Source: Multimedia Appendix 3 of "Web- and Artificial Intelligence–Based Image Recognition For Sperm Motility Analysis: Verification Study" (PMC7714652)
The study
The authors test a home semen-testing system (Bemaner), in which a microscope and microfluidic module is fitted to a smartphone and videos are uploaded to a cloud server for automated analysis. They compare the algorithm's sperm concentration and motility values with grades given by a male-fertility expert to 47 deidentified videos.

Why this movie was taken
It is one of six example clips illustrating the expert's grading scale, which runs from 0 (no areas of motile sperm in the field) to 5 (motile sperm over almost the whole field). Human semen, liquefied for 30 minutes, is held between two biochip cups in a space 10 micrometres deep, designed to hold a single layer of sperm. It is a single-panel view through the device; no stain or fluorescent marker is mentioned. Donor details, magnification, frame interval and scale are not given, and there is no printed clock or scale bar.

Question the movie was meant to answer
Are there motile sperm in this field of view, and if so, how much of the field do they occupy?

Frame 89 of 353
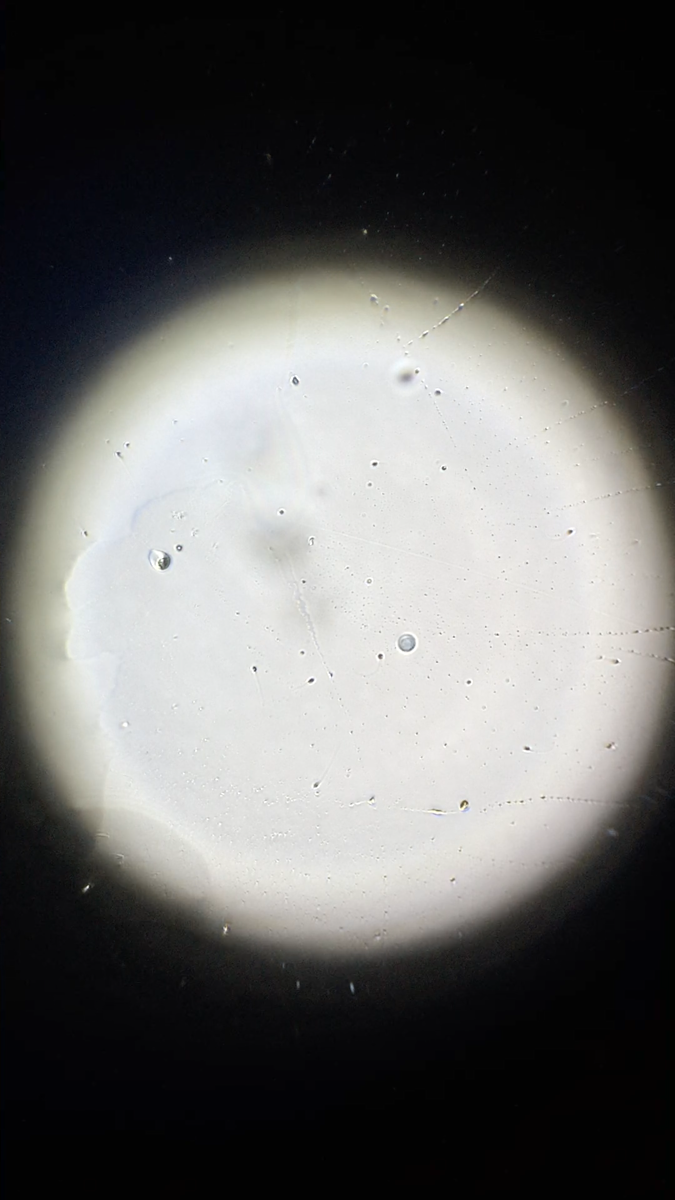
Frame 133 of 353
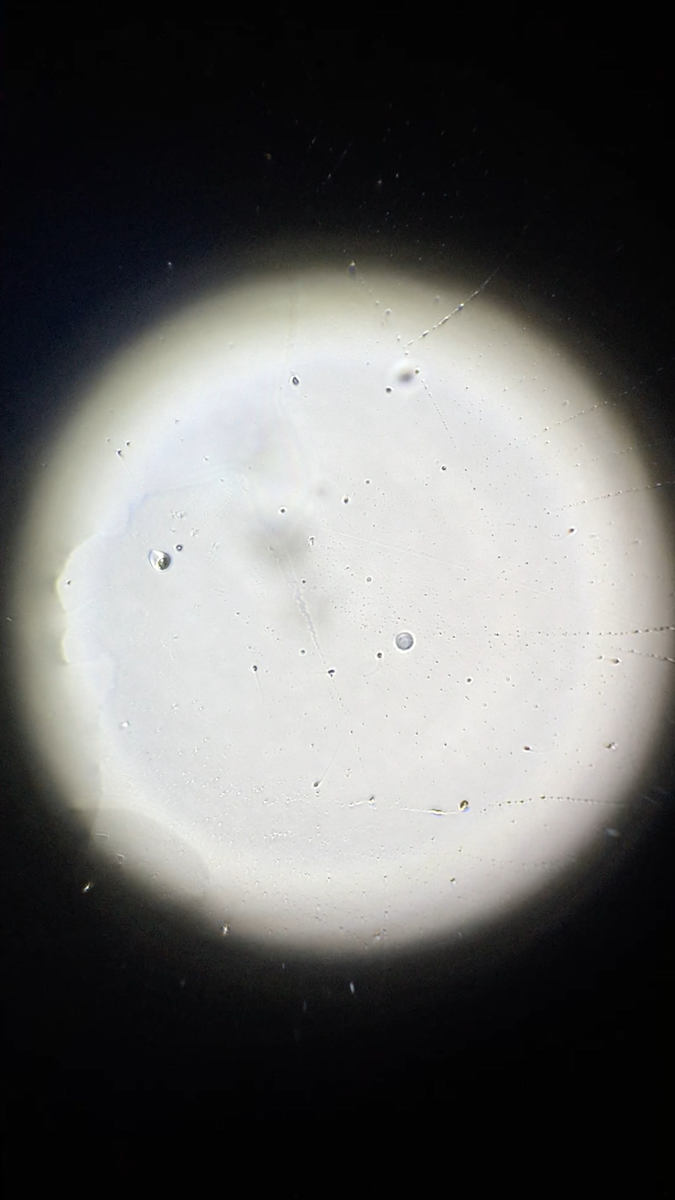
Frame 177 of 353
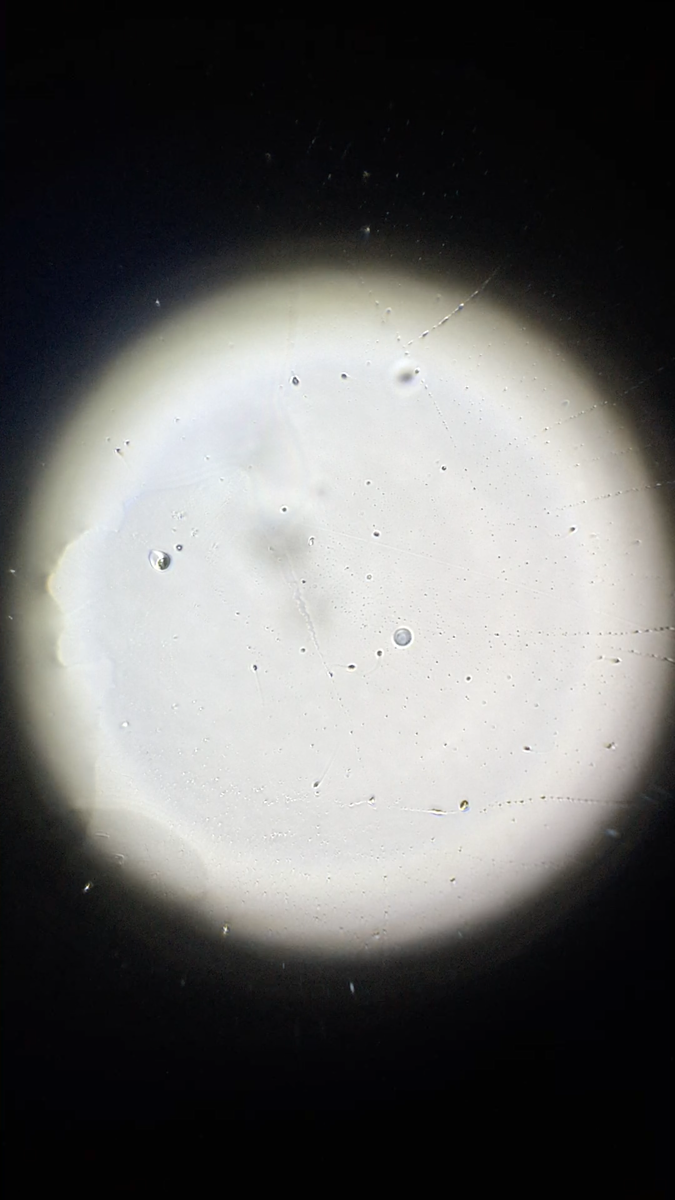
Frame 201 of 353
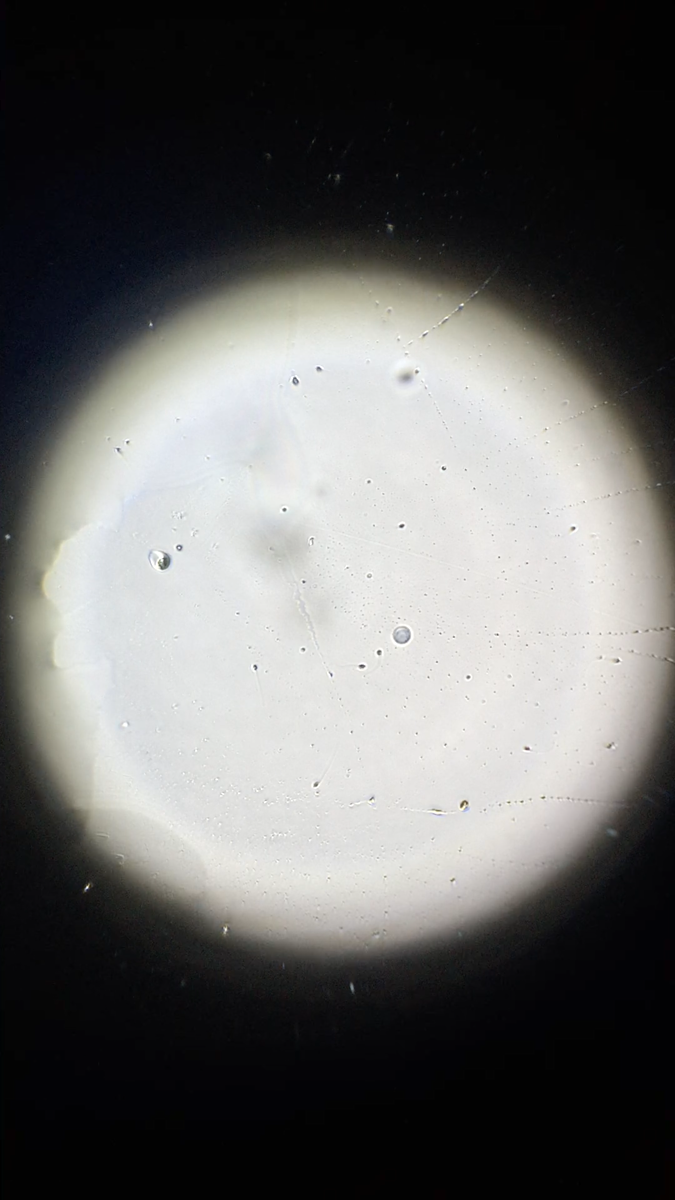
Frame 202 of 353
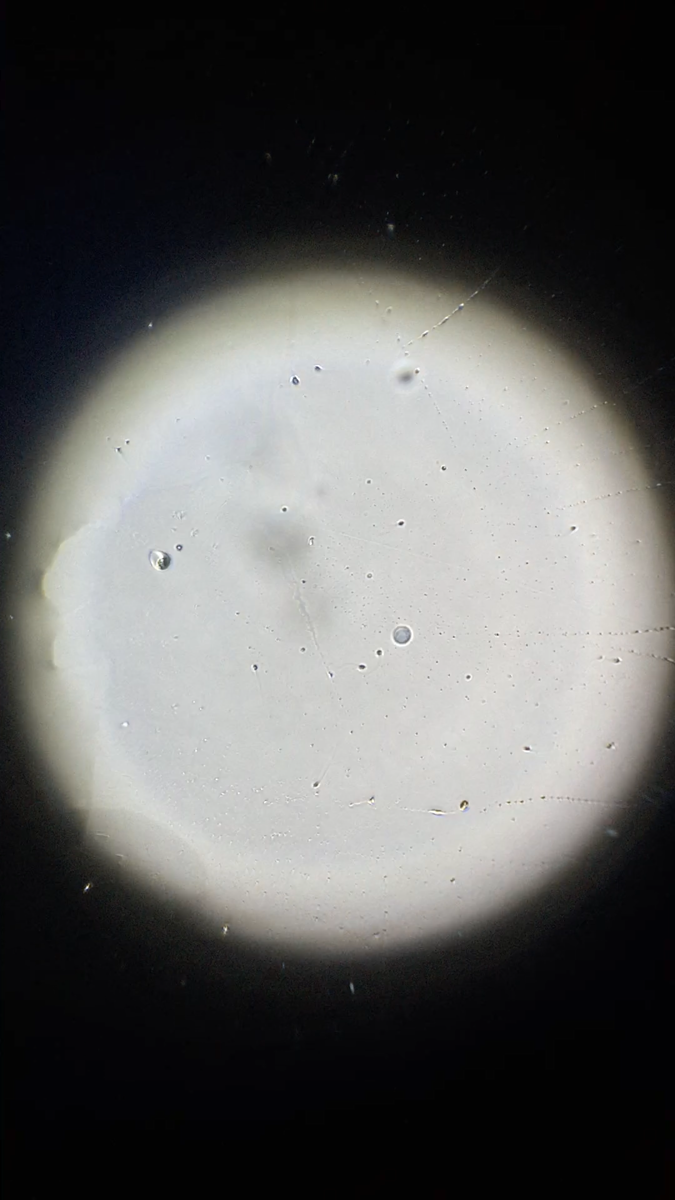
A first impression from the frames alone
The circling sperm move their loops in different directions, so weak flow does not explain the loop drift. On its second lap the upper-field cell turns through the top of its loop about frames 300-312, clearly higher and further left than on the first lap (about frames 71-81). The shift is roughly a third to half of a loop diameter. The margin cell's loop moves the other way: the rightmost point of its second lap (about frame 303) lies to the right of and slightly below that of the first (about frame 101), roughly a quarter diameter. That runs against both the outward creep of the margin and the mainly upward drift of loose particles. Notes 13-19 already place the rim circler's second loop further left. A shared flow would move all loops alike. Each loop may therefore migrate because the cell's beat asymmetry varies around the lap or slowly with time, or because the cells sit at depths with different flow. The notes treat the loops as repeated circles and do not discuss their drift.

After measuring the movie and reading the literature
Sperm loops drift; one through uneven turning
All three circling human sperm measured in this clip shift their loops each lap, in different directions and further than nearby loose particles; in the one cell that could be tested cleanly, most of the shift came from uneven turning at nearly steady speed, a kind of wandering already measured in bull sperm.

Several sperm in this nearly empty field swim in circles, and the first reader noticed that the circles do not repeat in place. That is right for 3 of 3 cells. A time-coded projection shows three open loops. Compared with itself one lap later at the same heading, the upper cell has moved about 33 px left and 26 px up, half a loop diameter; the margin cell 12-21 px right and up to 16 px down; the rim cell about 28 px left. Fixed marks move 0.4 px. Loose particles near the loops move about 4-11 px per lap, mostly upward. The leftward creep of the margin is opposite to the margin cell's shift, and this cell crosses the margin line unhindered, so the line is probably not a barrier in its plane (inference).

One shared current is therefore excluded. The reader's two replacements, uneven turning or different currents at different depths, could be told apart in only 1 of 3 cells. A current carrying a circling cell must make it faster downstream and slower on the way back. The upper cell's drift would need a speed swing of about 0.17 px/frame; the track shows about 0.04. The same fit recovered the full swing from a synthetic flow-driven track and almost none from a turning-only track, and trimming the ends did not alter this. Replaying the measured headings at constant speed reproduces most of the displacement, (-26,-23.5) of (-29.8,-26) px; uniform turning with the measured speeds gives almost nothing. Uneven turning is the main cause for this cell, with perhaps a quarter to a third left for advection.

For the other two cells the cause is open. The margin cell turns less tightly on its second lap, but a uniform flow fits its track almost as well (3.6 against 2.9 px) and its speed test is inconclusive. The rim cell passes through the dark rim and cannot be tested.

One circler in the grade 2 clip shifts about 19 px per lap, several times the local particle drift but in a similar direction, so it repeats the shift without settling the cause.

Tails were not measured, shear- or wall-induced turning remains possible, and 1.1-1.5 laps cannot separate random change from a heading-tied cycle.

The source paper says nothing about paths. Bull sperm circles are known to have wandering centres, attributed to beat noise, and work on human sperm states that net drift requires the beat's steering phase to change. This is a small human example of a known behaviour.

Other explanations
One shared flow carrying all loops: rejected by 3 of 3 cells, which move in different directions and 2.5-6 times further than loose particles. Under 3%.
Different flow at each cell's depth: rejected as the main cause in 1 of 3 cells (upper; about 5% left). Not excluded in 2 of 3: margin speed fit (-0.006+/-0.021,0.060+/-0.047) against expected (0.094,0.030), with a control that recovered only (0.076,-0.006); rim fit dominated by the dark arc. About 30% for those two.
Flow- or wall-induced turning (shear rotating the cell): also changes curvature at constant speed, so no test here excludes it. Loose particles move only 0.02-0.05 px/frame against 1.0-1.3 px/frame swimming, so visible shear looks weak. About 10%.
Camera drift, lens distortion, fitting error: frame motion 0.4 px, fit rms mostly 0.5-1.4 px; distortion was not calibrated but repeated passes lie nearly in the same place. Under 3%.
Head swing: smoothing over sigma 5-14 frames does not change the conclusion.
Rolling: would normally reverse the turning sense; no reversal in the upper or margin track. Low.

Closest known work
Nearest: PMC8387022 (opened), bull sperm. Non-rolling sperm swim circles whose centre wanders diffusively; centre speed and mean square displacement are plotted (its Figures 2E-F and 3) and attributed to non-thermal noise in the tail beat. Same: wandering circle centre. Differs: bull sperm in prepared media, many laps. Left as new here: only that the same kind of wander is seen in 3 human sperm in a thin semen chamber, with speed and turning separated in 1 of them.
PMC5680276 (opened), human sperm: turning rate of tethered cells varies slowly with beat harmonics; it states that constant phase gives a circle with no net drift and that net drift needs the phase to change. Same proposed mechanism; tethered cells and simulation.
PMC13187331 (opened), bull sperm: circling gait diffusive at long times. Same kind; other species.
PMC4354980 (opened), mouse sperm: beat asymmetry sets circular paths; a rare roll reverses them. No lap-to-lap drift in the passages read.
PMC6357160 (opened): tail analysis software, background.

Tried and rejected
Whole-track models: a fixed circle fails for all (12-43 px rms); uniform flow gives 3.2 px (upper) and 3.6 px (margin) against 2.1 and 2.9 px for heading-dependent turning, so shape alone prefers turning only modestly and the speed test carries the argument. A curvature changing steadily with time fits the upper cell poorly (13.5 px) and the margin cell moderately (6.9 px). Rim-cell model fits were set aside because the track is weak in the dark rim. The first automatic track of the grade 2 circler was captured by a stationary sperm and redone with a tighter search. The first loose-particle tracks there jumped onto swimmers and were replaced by template matching; only two of seven seeds matched well without obvious capture.

